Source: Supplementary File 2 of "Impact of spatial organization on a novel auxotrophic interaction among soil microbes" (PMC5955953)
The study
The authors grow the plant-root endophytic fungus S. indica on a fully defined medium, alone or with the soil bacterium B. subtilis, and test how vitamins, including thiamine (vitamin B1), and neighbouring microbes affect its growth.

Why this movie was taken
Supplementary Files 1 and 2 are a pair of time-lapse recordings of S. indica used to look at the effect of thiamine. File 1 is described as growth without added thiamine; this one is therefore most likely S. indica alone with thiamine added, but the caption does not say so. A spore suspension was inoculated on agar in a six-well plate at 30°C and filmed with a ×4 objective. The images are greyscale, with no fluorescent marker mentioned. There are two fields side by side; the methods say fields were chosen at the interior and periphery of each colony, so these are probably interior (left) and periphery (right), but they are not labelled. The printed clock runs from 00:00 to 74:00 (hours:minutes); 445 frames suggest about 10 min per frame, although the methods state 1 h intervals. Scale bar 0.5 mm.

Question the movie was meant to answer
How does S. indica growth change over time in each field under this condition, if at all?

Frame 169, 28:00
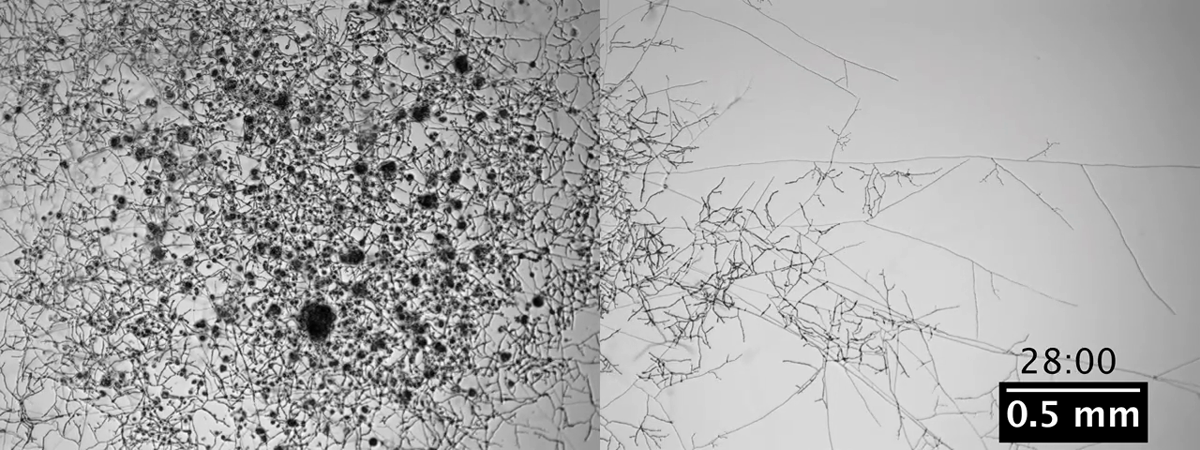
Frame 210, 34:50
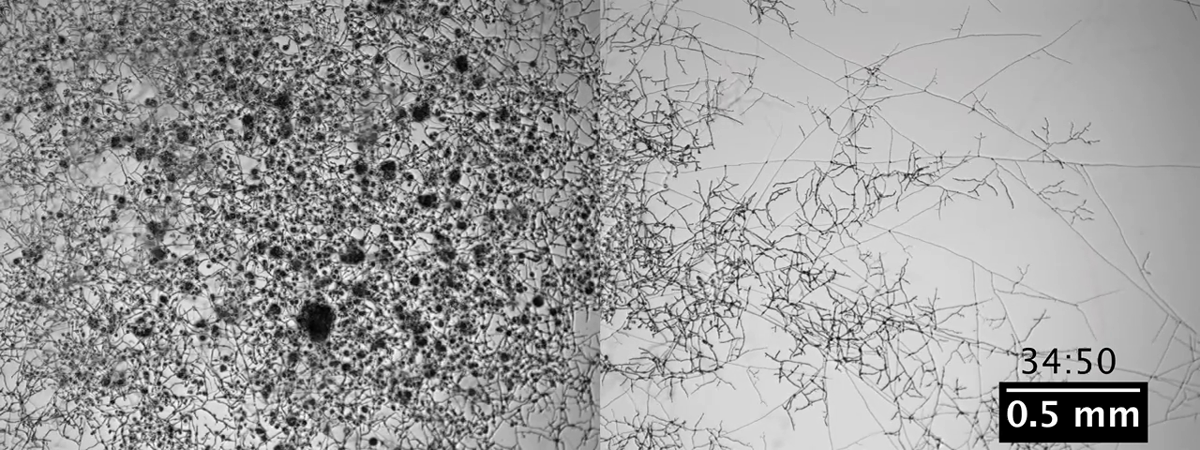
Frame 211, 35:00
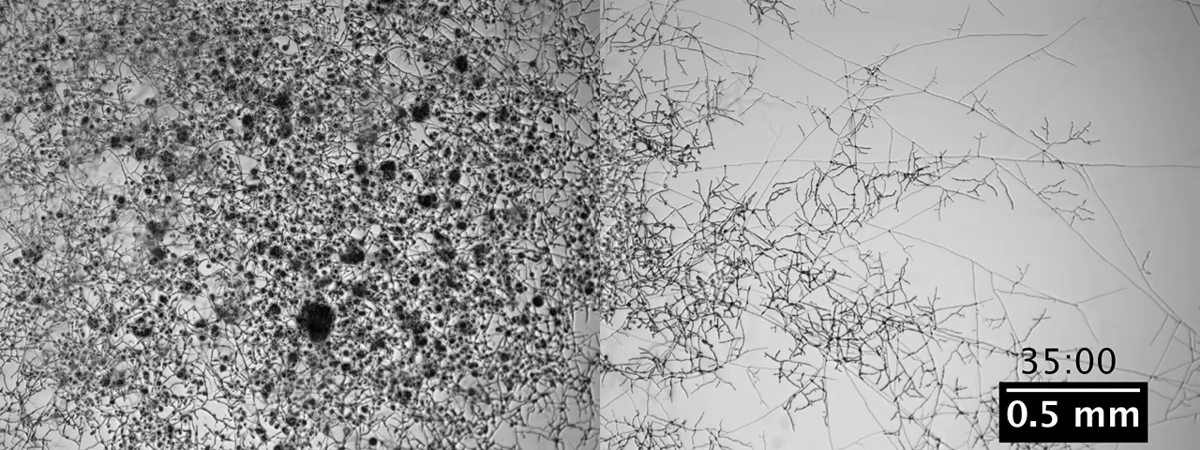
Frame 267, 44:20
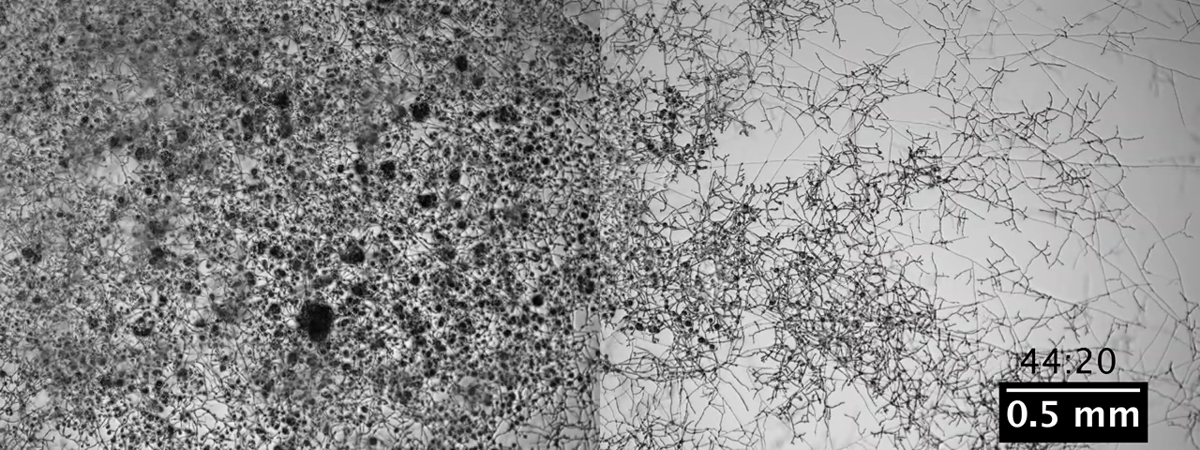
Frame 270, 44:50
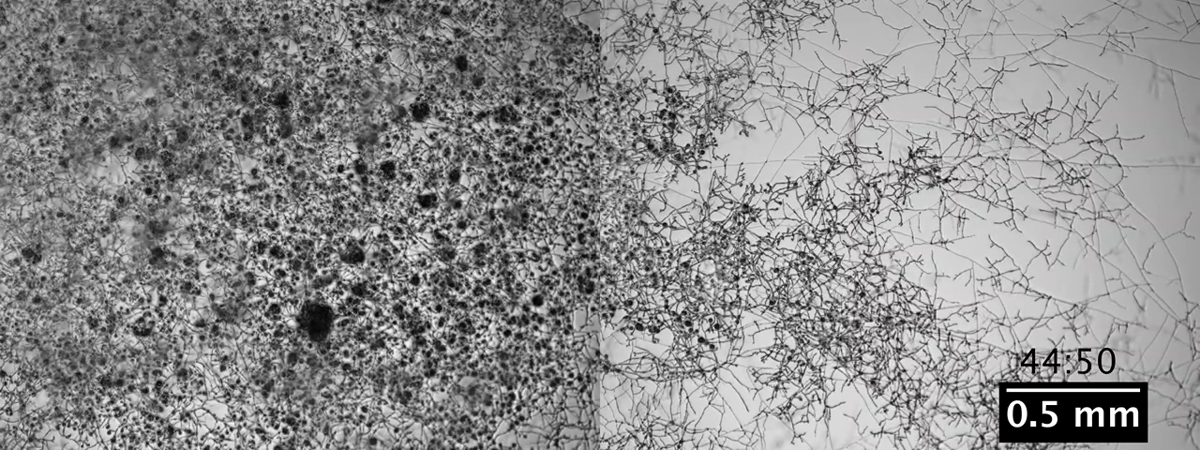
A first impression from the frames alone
A long-quiet hypha produces a ladder of short laterals within a few hours, and these swell almost at once. Seen: this lateral extends between about 25:20 and 29:30, then stays thin and nearly bare along its middle stretch for roughly 20 h. By 50:40 a row of several short side branches has appeared along it, and by 52:50–55:00 many of these carry dark round bodies. Exploratory tufts elsewhere elongate and fork for many hours before swelling, whereas these laterals seem determinate from birth. Inference: old hyphal compartments may receive a differentiation signal and form dedicated spore-bearing branches, rather than merely converting tips that have run out of growth. Regular spacing could reflect one branch per compartment, but septa are not resolved. An earlier note mentions the laterals but not the long quiet period or the near-synchrony.

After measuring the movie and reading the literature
Fungal "ladder" partly built by neighbouring threads
Along one thin fungal thread that seemed to sprout a sudden row of spore-bearing side branches, three of the four additions that could be dated were branches arriving from neighbouring threads over about five hours, and the swelling came hours later, roughly when other outer areas of the colony also began to swell.

The question was whether an old, quiet hypha of Serendipita indica suddenly makes its own row of spore-bearing branches. What could not be tested comes first: at ×4 with no marker, fusion cannot be told from overlap, nor a branch of the old hypha from one made by a hypha lying on it.

The best match is one hypha running straight down beside the dense patch. It grew at about 25-28 h and was nearly bare at 42 h, with dark material on at most 6% of its length. By 50:40 a ladder lay along it, and round bodies followed. At frame 305 cover was 0.73 against a mean of 0.34 on shifted lines, and 0 of 492 other placements reached it; at frame 280 the excess was weak. One of three long laterals measured shows this.

Its origin differs from the reader's account. Of four additions I could date, three were branches arriving from other hyphae: one from the left at about 42 h, and a rail and a fork from the right at about 46-47 h. The fourth, at about 48:30-49:00, has no resolved origin. Darkening spreads in V-shaped fronts, several from contact points. The hypha had also produced a node and side branch near 29-32 h. Staggered emergence and foreign branches are two of the reader's own refutation conditions.

The one short branch followed took 5.5-7 h to become round. Round bodies begin in other outer regions at roughly 48-52 h, as in the ladder. Against my reading, the ladder's index rises faster than in those regions (0.074 against 0.005-0.031 at frame 320).

The best explanation is ordinary infilling: late branches from two tufts meet an old hypha and growth continues along it. I put this at about 65%. It is not higher because several earlier crossings of the same hypha gave no ladder for many hours, another lateral has V-shaped fronts without a ladder, and most rungs were not individually traced.

The no-thiamine control stops growing and the co-culture movies are too small, so there is no repeat. In the parts of the paper read, field density and end-point spores are measured and this is not discussed. Lateral infilling and hyphal merging are known in other fungi, nearest in Podospora (also 31, 37). What remains is a description of one hypha, and a weak lead that contact may help place spore clusters. Interest is low.

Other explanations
1. Spontaneous differentiation of old compartments (first reader). For: short final branches; the ladder's round-body index rises faster than in three other outer regions; one of 4 dated additions has no resolved outside origin. Against: 3 of 4 come from outside, starts are staggered, 2 of 3 bare laterals make no ladder. About 10%.
2. Contact or fusion reactivates the old hypha, which then branches itself. For: nodes darken at contact and fronts start there. Against: several earlier crossings gave no ladder for hours. About 20%; not separable from the main account at this magnification.
3. Chance crowding of independent branches over the line. For: cover at frame 280 is not exceptional (3.0% of placements), A was hand-picked, B and C show no excess (B 0.09 v 0.11, C 0.06 v 0.15 at frame 305). Against: 0 of 492 placements at frame 305. About 5% alone.
4. Drift or repeated frames: excluded at frames 160-330. Focus was not measured. Under 2%.

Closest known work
Nearest: PMC7035296 (opened by passages), Podospora anserina network imaging: subapical lateral branching fills the colony, a tip reaching a hypha is expected to merge, and overlap v fusion is optically ambiguous. Same: late infilling and contact. Differs: an ascomycete, no spore formation discussed in the passages read. PMC10213032 (opened): apical v lateral branching behind the front. PMC2728830 (opened): hyphae fuse tip-to-tip or tip-to-side although they usually avoid one another. PMC7076966 (opened): many S. indica chlamydospores on agar by day 8. PMC3497943 (opened): S. indica review, nothing of this kind in passages returned. What is left as new: only a description of one such hypha in S. indica becoming lined with swollen branches after neighbours reach it.

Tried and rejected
Laterals B and C as the intended hypha: no ladder by frame 331, though C's kymograph also has two V-shaped fronts (about 25-50 and 80-95 px), so such fronts are not peculiar to A and do not by themselves make a ladder. First kymograph script failed and was rerun. Scale-bar detection printed nothing. Not done: blind count of every rung, swelling time for more than one branch, spacing against septa (not resolved), ladder search on more than 3 laterals.

